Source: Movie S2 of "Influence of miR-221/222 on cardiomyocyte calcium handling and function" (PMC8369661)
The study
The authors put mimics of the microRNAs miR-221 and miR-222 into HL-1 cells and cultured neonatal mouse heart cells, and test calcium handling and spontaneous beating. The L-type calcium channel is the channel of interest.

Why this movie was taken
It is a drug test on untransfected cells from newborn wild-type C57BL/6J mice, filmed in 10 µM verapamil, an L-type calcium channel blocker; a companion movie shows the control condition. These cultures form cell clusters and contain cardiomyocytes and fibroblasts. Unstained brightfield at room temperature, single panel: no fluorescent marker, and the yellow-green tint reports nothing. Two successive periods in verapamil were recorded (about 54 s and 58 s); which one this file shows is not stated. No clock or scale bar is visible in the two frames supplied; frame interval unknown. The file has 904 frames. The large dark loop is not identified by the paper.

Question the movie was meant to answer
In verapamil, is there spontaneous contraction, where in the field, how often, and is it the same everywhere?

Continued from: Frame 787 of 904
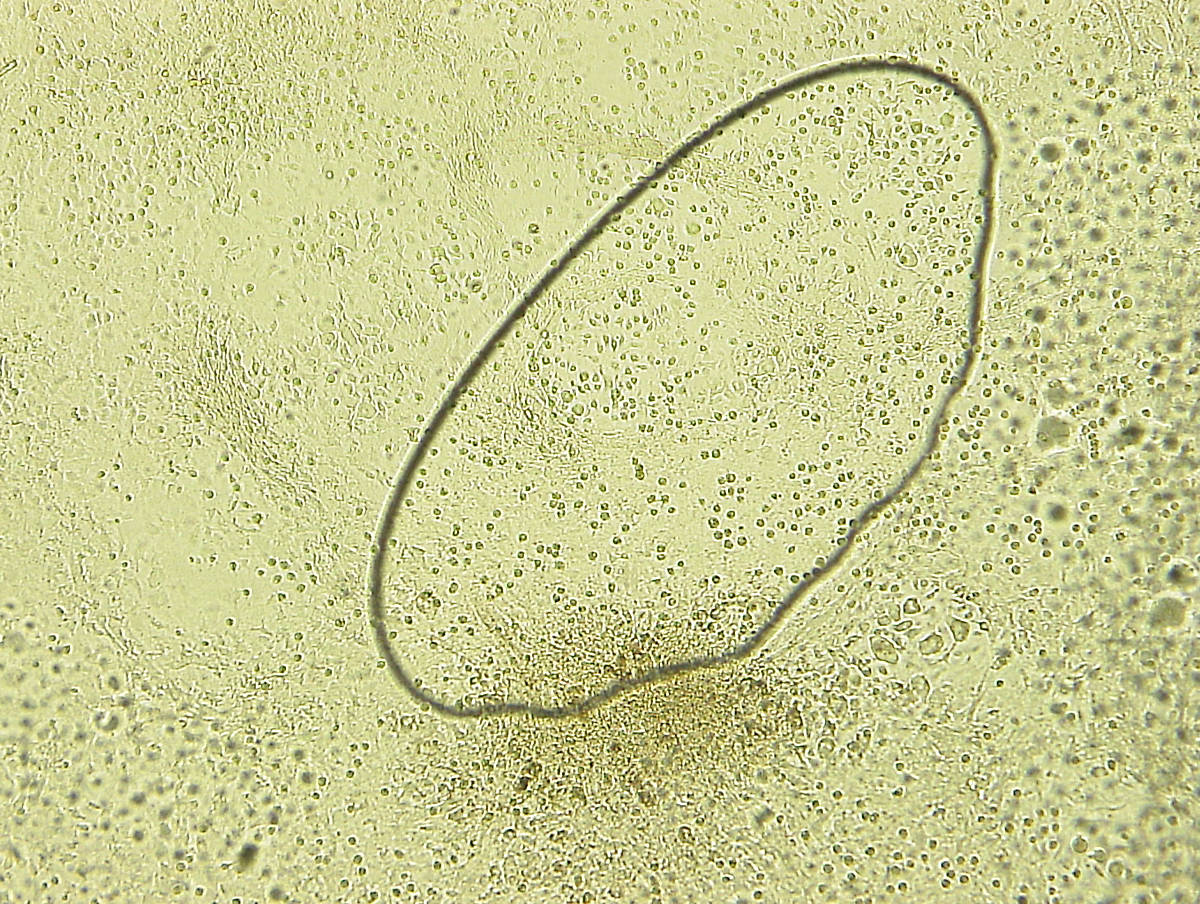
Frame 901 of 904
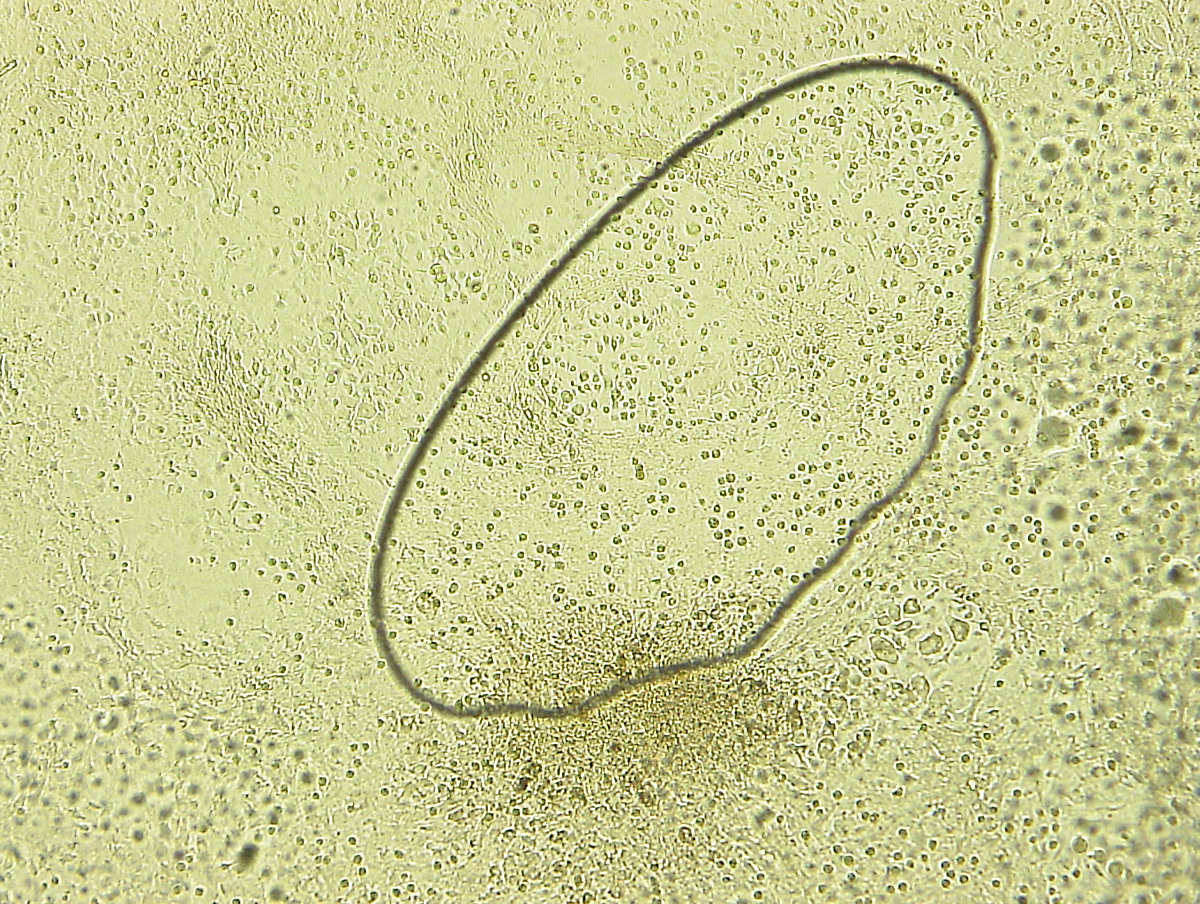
The dense cluster twitches weakly at the start, rests for nearly 3 s, fires a last volley of three weak to moderate twitches in about 0.75 s, and then shows no contraction for more than 3 s. Its pulls here are roughly a third to two thirds as strong as those in the middle of the recording. The cells that move most are still the cluster's own, and they still converge on its middle.

The volleys have thus become rarer and weaker toward the end, which suggests a declining drive or calcium supply under verapamil. The final rest is about as long as the longest earlier ones, so it does not yet show that beating has stopped.

The strand and neighbouring cells hold still. Two loose bodies, one crossing the loop's interior and one outside it, drift in parallel at similar speeds, as expected of medium flow rather than beating.

Overall, spontaneous contraction survives in verapamil as dozens of twitches, grouped in volleys and, after the opening seconds, confined almost wholly to this cluster. Residual L-type current, T-type channels or sarcoplasmic reticulum release could sustain them.

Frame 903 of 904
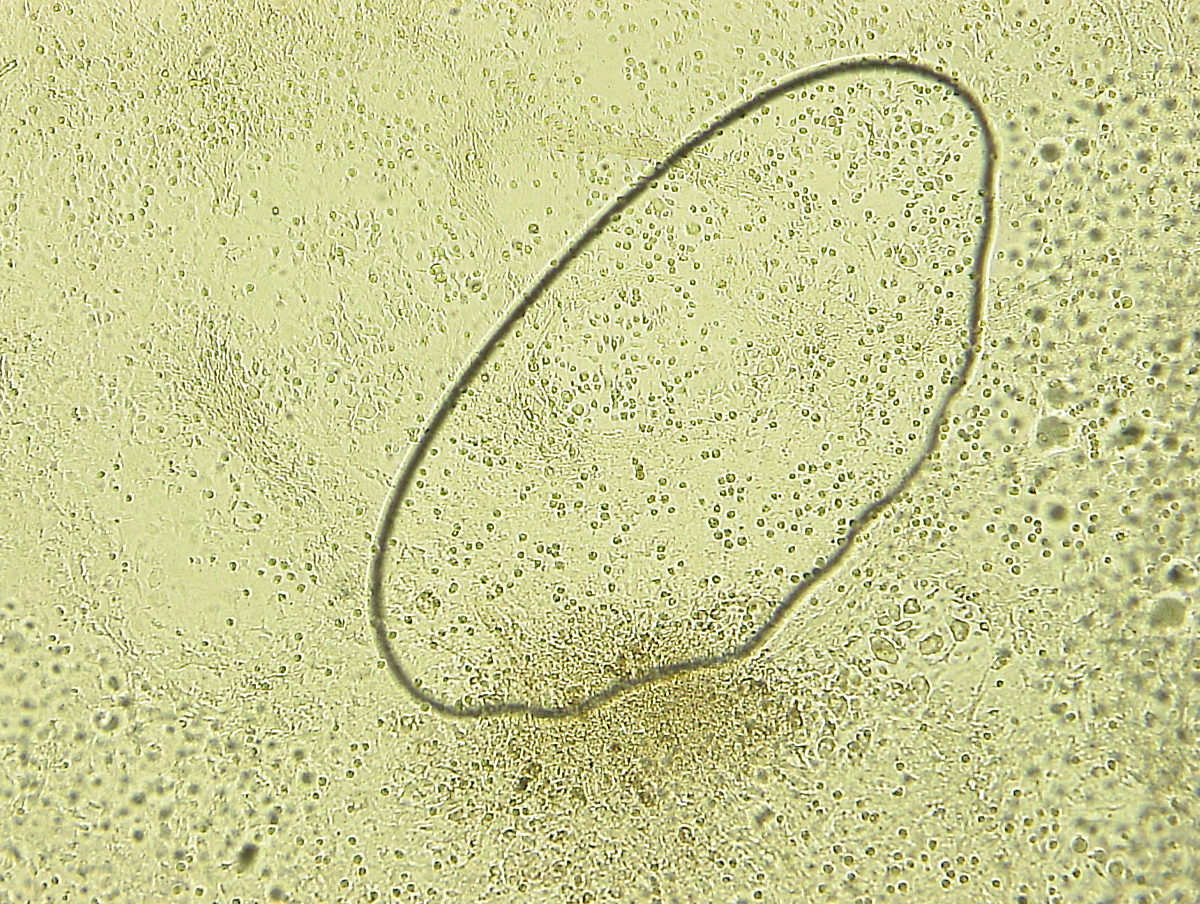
The dense cluster remains relaxed at the end of the recording. The dark cell body on its outer flank keeps its resting place relative to the loop and the blurred lump, and the large rounded cells beside the cluster hold their spacing. The finer grain within the cluster is redrawn without displacement, so it reflects compression rather than shortening. The aligned strand is also still.

This step lasts only about 0.12 s in real time, but it closes a rest of about 3.5 s since the last twitch. The recent volleys began about every 3 s, and more than 4 s have passed since the last one began, so the next is overdue. That fits a drive that is still slowing, though one late volley cannot show that the pacemaker has failed.

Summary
In newborn heart cultures, spontaneously depolarising myocytes excite neighbours through gap junctions. L-type calcium entry normally triggers sarcoplasmic reticulum release and shortening, and SERCA and sodium-calcium exchange then allow relaxation. Verapamil should weaken that trigger.

Times assume the file plays one recorded period in real time (54 to 58 s). The dense cluster at the loop's lower edge beats from the first half second. Cells converge on its middle and recoil within about a quarter of a second, in roughly 46 clear twitches and several weaker ones. They come in irregular runs: single beats, or volleys of two to six, with rests of 1 to 3 s. In the first few seconds a patch of cells on the cluster's outer side contracts with it and cells beyond the other flank shift; these responses fade and are almost gone by about 10 s. The cluster's own pulls grow to a maximum around 16 s and weaken over the last 10 s. The last twitch is near 52 s. It ends relaxed, not in contracture, so its resting calcium probably stays low. The aligned strand crossing the loop never pulls, while loose bodies drift with the medium.

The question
Yes, spontaneous contraction survives 10 µM verapamil. It occurs in the dense cluster and, only early on, in small groups beside it. The rate averages about 50 clear twitches a minute, but it is uneven: intervals range from about a quarter of a second to about 3 s. Late in the movie volleys start 2.5 to 3 s apart, and more than 4 s have passed since the last one began when the recording ends.

Activity is not the same everywhere. The untreated companion movie shows what appears to be the same field. There the cluster beats about as often per distinct image (48 in 437, against 46 in 452), but with roughly half the relative variation in interval. The outer patch contracts with it throughout, and the strand contracts steadily at its own, slightly faster rhythm. If both were filmed at the same rate, verapamil has here silenced other sites and broken up the rhythm more than it has cut the cluster's beat count. One field in each condition cannot establish a general effect.

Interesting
1. The strand beats in the control and is still in verapamil, while the cluster carries on. The strand therefore contains contractile cells, and its stillness is unlikely to mean fibroblasts. The cluster may rely less on L-type current; T-type channels can speed spontaneous contraction in neonatal rat myocytes (PMC6212903). Survival is notable because another L-type blocker, nifedipine, has been reported to suppress spontaneous electrical activity completely in cardiomyocyte cultures (PMC9541716). Confident of the difference, unsure of its cause. Calcium imaging with T-type block or ryanodine would separate the sources.

2. The cluster's beats group into volleys, and the outer patch drops out within seconds. Verapamil block that builds with activity and lifts at rest could explain both, as could loss of conduction between groups. Moderate confidence in the pattern, low in the mechanism. Voltage imaging across cluster and patch, and washout, would test it.

3. The loop's upper edge creeps slowly outward past attached cells between frames 1 and 903, while its edge at the cluster hardly moves. It is therefore not fixed to the cell layer there. It could be a bubble or fluid boundary pinned by the cluster, which might alter local drug or oxygen supply. Confident of the creep, unsure of its identity. Refocusing and replacing the medium would test this.

